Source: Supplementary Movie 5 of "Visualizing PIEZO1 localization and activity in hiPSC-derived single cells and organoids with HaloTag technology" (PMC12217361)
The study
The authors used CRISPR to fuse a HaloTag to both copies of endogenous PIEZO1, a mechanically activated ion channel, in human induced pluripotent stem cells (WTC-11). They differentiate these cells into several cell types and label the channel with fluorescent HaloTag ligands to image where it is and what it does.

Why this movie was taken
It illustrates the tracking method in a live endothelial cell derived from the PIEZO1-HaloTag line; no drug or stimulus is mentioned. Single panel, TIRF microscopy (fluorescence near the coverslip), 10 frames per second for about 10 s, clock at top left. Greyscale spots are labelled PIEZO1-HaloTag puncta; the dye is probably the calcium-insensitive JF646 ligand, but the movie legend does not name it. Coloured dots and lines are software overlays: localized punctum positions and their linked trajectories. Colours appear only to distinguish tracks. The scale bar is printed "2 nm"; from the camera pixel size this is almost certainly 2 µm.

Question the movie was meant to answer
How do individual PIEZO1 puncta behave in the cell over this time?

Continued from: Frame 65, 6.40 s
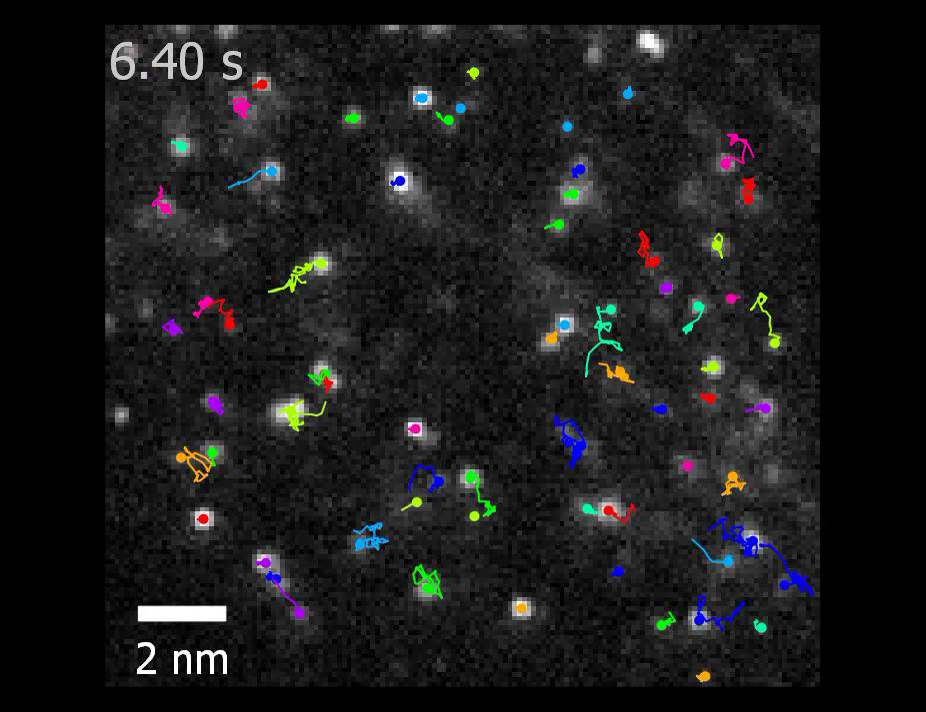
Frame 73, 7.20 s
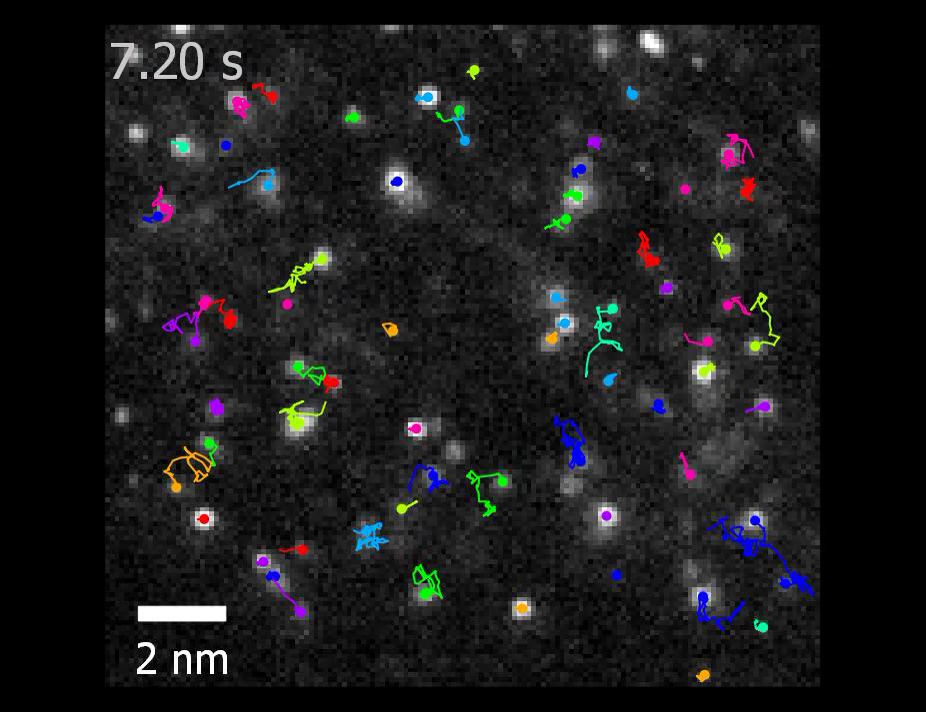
Some PIEZO1 signals held at one place contain puncta that can part. Just below centre, a bright signal resolves into two by 6.90 s, about 0.5 µm apart. They continue in opposite directions to roughly 1.3 µm, each dimmer than the original. This favours separating channels or small clusters over one cluster moving intact. Left of centre, the recurrently overlapping pair reopens to about 0.8 µm, again arguing against stable binding.

Below and right of centre, the recently sharpened punctum broadens and dims at 6.80–6.90 s, then is compact and bright again from 7.00 s within about 0.3 µm of its earlier position, under a new track. A brief axial excursion, fast motion during exposure or an exchange of puncta could explain this; the broken track alone does not indicate internalization. Its dim neighbour is lost after 6.60 s, and a hazy spot about 1 µm from the bright punctum may be that neighbour.

Several bright puncta still hold their places to within about 0.1 µm relative to one another, despite a shared creep of almost 0.15 µm since the start, so a persistently restrained population remains.

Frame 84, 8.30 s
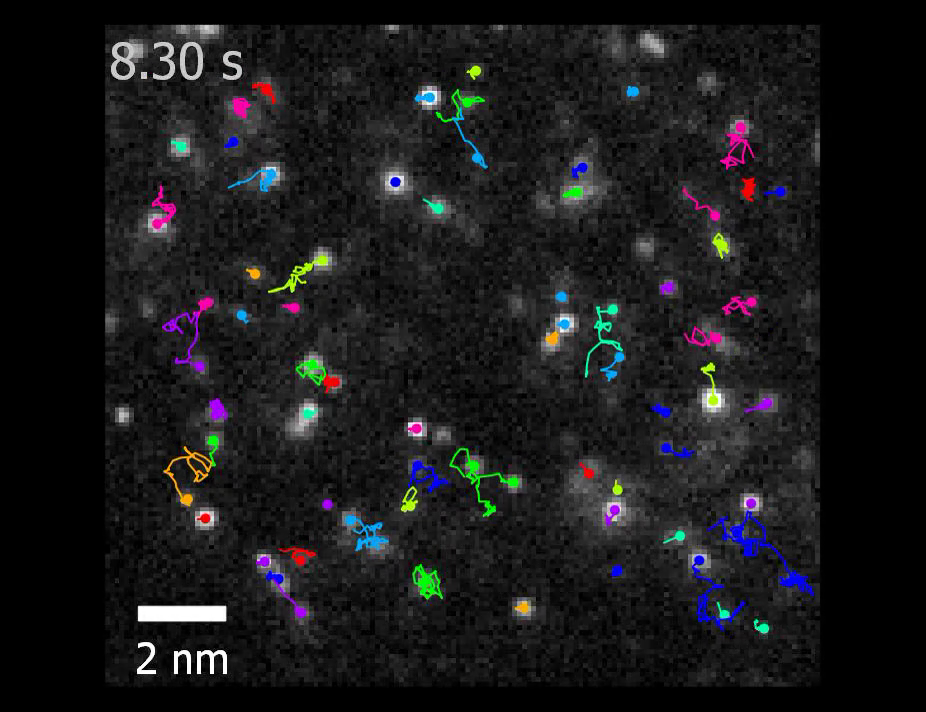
A restrained PIEZO1 punctum on the right leaves its small area and lands on an occupied site. It starts to move near 7.20 s, travels about 0.7 µm by 7.60 s, and stops where a dimmer, still punctum had sat. The joint signal is at first about as bright as the two together, later brighter, and holds to 8.30 s. This could be a hop between trapping sites, perhaps through a gap in the cortical cytoskeleton; sharing a site for 0.7 s does not show binding.

Below and right of centre, a wandering punctum comes from about 1.4 to 0.75 µm of a bright, nearly still one by 7.80 s. By 8.10 s the still signal has dimmed, shifted slightly and spread into haze with new tracks nearby, while the visitor's track has ended. Cluster splitting, axial movement or mixing of neighbours could explain this; it shows neither binding nor internalization. Lower on the right, a different bright punctum broadens and resolves into two by 7.80 s, about 0.75 µm apart; the brighter ends about 0.8 µm from its place at 7.20 s.

Other signals are lost in place. A still punctum near the top goes dark within about 0.2 s near 7.50 s, and one near the bottom loses about a third of its brightness near 7.40 s. Such steps fit bleaching or blinking of a few labels better than movement. Near another immobile punctum at the top, haze clears and a dim punctum is later tracked about 1.1 µm away, possibly a departing companion.

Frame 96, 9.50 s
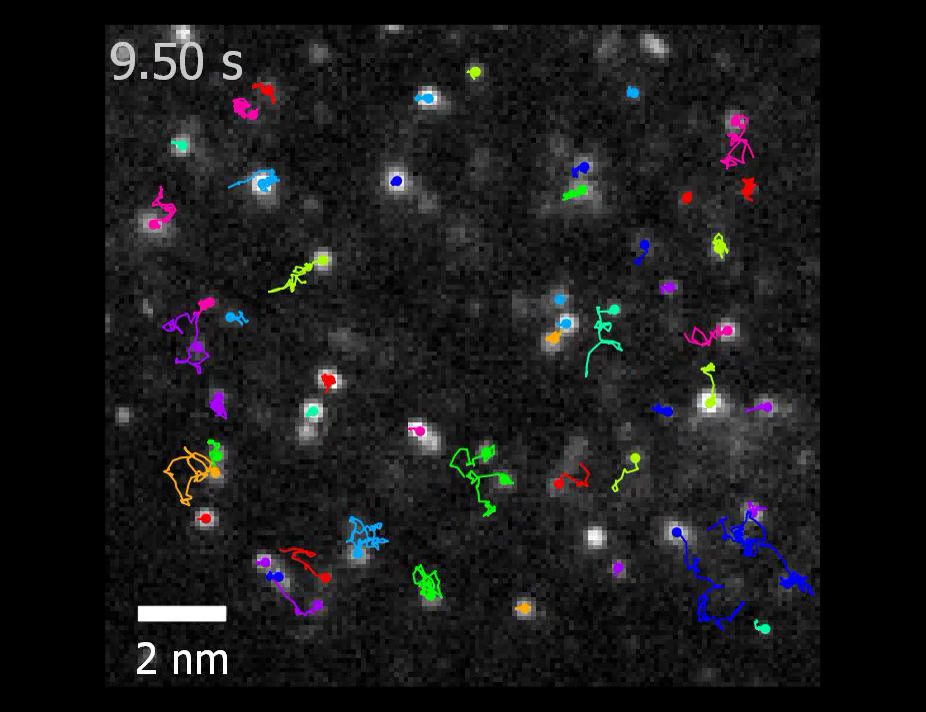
The composite PIEZO1 signal below and right of centre comes apart, showing that closely spaced puncta can disperse independently. Two flanking puncta separate from about 0.75 to 1.8 µm. The dimmed, formerly still punctum stays hazy until about 9.10 s, then sharpens and lies about 0.75 µm from its 8.30 s position by 9.50 s. Its recovered brightness makes lasting loss from the membrane or bleaching unlikely; overlapping neighbours, perhaps with some axial movement, fit better. Its final position is untracked, so its identity is probable rather than certain.

Other puncta converge. Left of centre, the recurrent pair becomes one bright, unresolved signal again. Near the centre, a wanderer approaches the dim companion of a restrained punctum; its track then ends as the joint signal elongates and tightens, suggesting overlap rather than internalization. At the lower left, another moves about 0.9 µm to within 0.4 µm of a neighbour. Restraint and diffusion thus still coexist, with encounters but no demonstrated binding.

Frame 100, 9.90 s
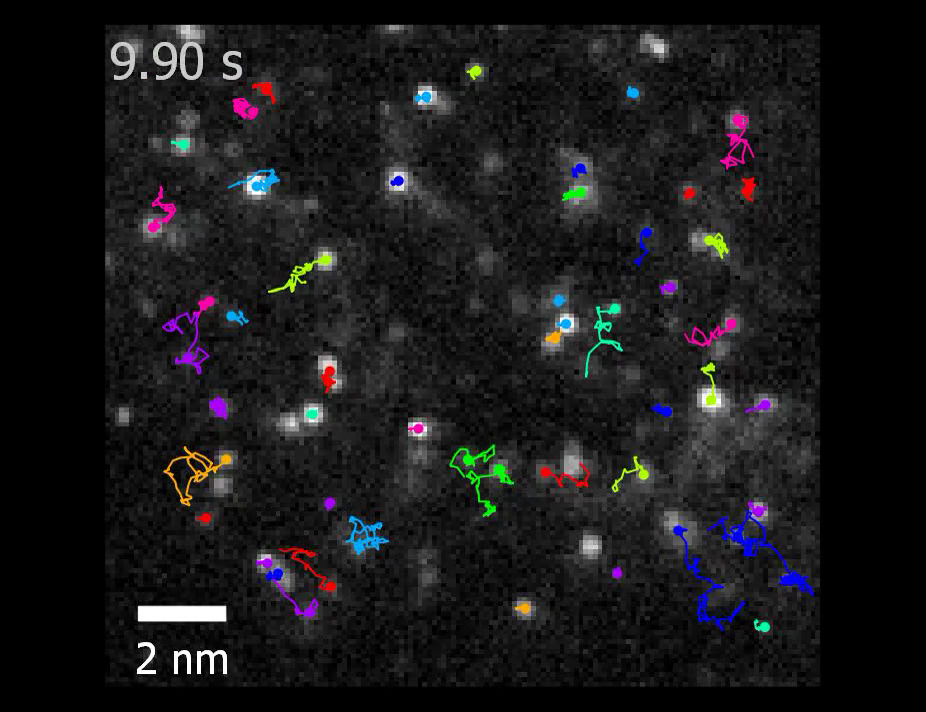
PIEZO1 contacts at the endothelial membrane keep coming undone as the recording ends. Near the centre, the tightened joint signal splits within about 0.2 s: the restrained punctum hardly moves while a dim, partly blurred partner ends about 0.6 µm away, so that encounter was brief. Left of centre, the recurrent signal elongates again, and a neighbouring bright punctum regains a companion about 0.5 µm away.

Below and right of centre, the recovered punctum stays compact and bright, which further weakens bleaching or lasting loss. Its flanking traveller elongates from 9.70 s and dims, perhaps through overlap, fast movement or a shift in depth. A restrained punctum at the lower left fades at 9.90 s, too late to distinguish blinking, bleaching or departure.

Several compact puncta still barely move. Over ten seconds, PIEZO1 thus shows restrained and wandering behaviour, with switching between them. Cytoskeletal or adhesion trapping is plausible but untested, and channel opening was not measured here.

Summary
PIEZO1 is a trimeric cation channel that, from other work, opens when rising membrane tension flattens its curved dome. Where it sits and how it moves may therefore affect which forces reach it. In this endothelial cell, endogenous PIEZO1 begins as scattered puncta (0.00 s) and never collects into one large patch. By 0.50 s some puncta barely move while others travel 0.6–0.8 µm in different directions, and both behaviours last to 9.90 s. Individual puncta also switch. A mobile punctum joins a still one near 1.8 s and parts from it at 2.30–2.50 s, a wanderer leaves its small area near 3.50 s, and a confined punctum hops about 0.7 µm by 7.60 s onto a neighbour's site, then stays. Contacts form and reverse repeatedly, while composite signals come apart near 6.90 s and 8.10–9.50 s. Lateral diffusion interrupted by temporary traps, perhaps cytoskeletal or adhesive, best explains this. Some signals probably also shift in depth (6.10 s), and a few still ones dim in sudden steps (near 7.50 and 9.90 s), as bleaching or blinking labels would.

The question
The movie answers it partly. PIEZO1 puncta are heterogeneous: the frames at 0.00, 2.50, 4.20, 7.20 and 9.90 s show compact puncta holding nearly the same places beside others with long, turning paths. Separate tracking of PIEZO1-tdTomato in mouse cells also found mobile and immobile classes (PMC12820997). Changes near 2.30, 3.50 and 7.20–7.60 s show that mobility can change within one punctum's history. Paths that reverse and differ between neighbours favour diffusion over directed transport. The movie does not show how many channels each punctum contains, although abrupt dimming hints at few labels in some, nor what restrains them or whether they open. Crossing paths, blinking and defocus break or swap tracks, and one cell for ten seconds gives no reliable diffusion rates or population fractions.

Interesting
First, restrained puncta creep together, steadily and in one direction, by about 0.15–0.2 µm between 0.00 and 9.90 s, while most keep their places within about 0.1 µm relative to one another. The shared shift is clear; stage drift is likeliest, cortical flow possible. Coverslip-bound beads and an actin label would separate them.

Second, several restrained neighbours, including pairs at the lower left and right of centre, keep roughly 0.4–0.6 µm spacing from start to end. A common scaffold could hold them, or separate anchors could; the spacing is clear, the cause speculative. Two-colour imaging with actin or adhesion markers, then actin disruption, would test this.

Third, one pair left of centre overlaps and separates repeatedly (3.50–9.90 s), with gaps of up to nearly 0.9 µm. This could reflect a shared membrane compartment, though identity swaps make confidence low to moderate. Sparse two-colour HaloTag labelling, compared with simulated independent diffusion, would test whether partners stay together longer than chance.

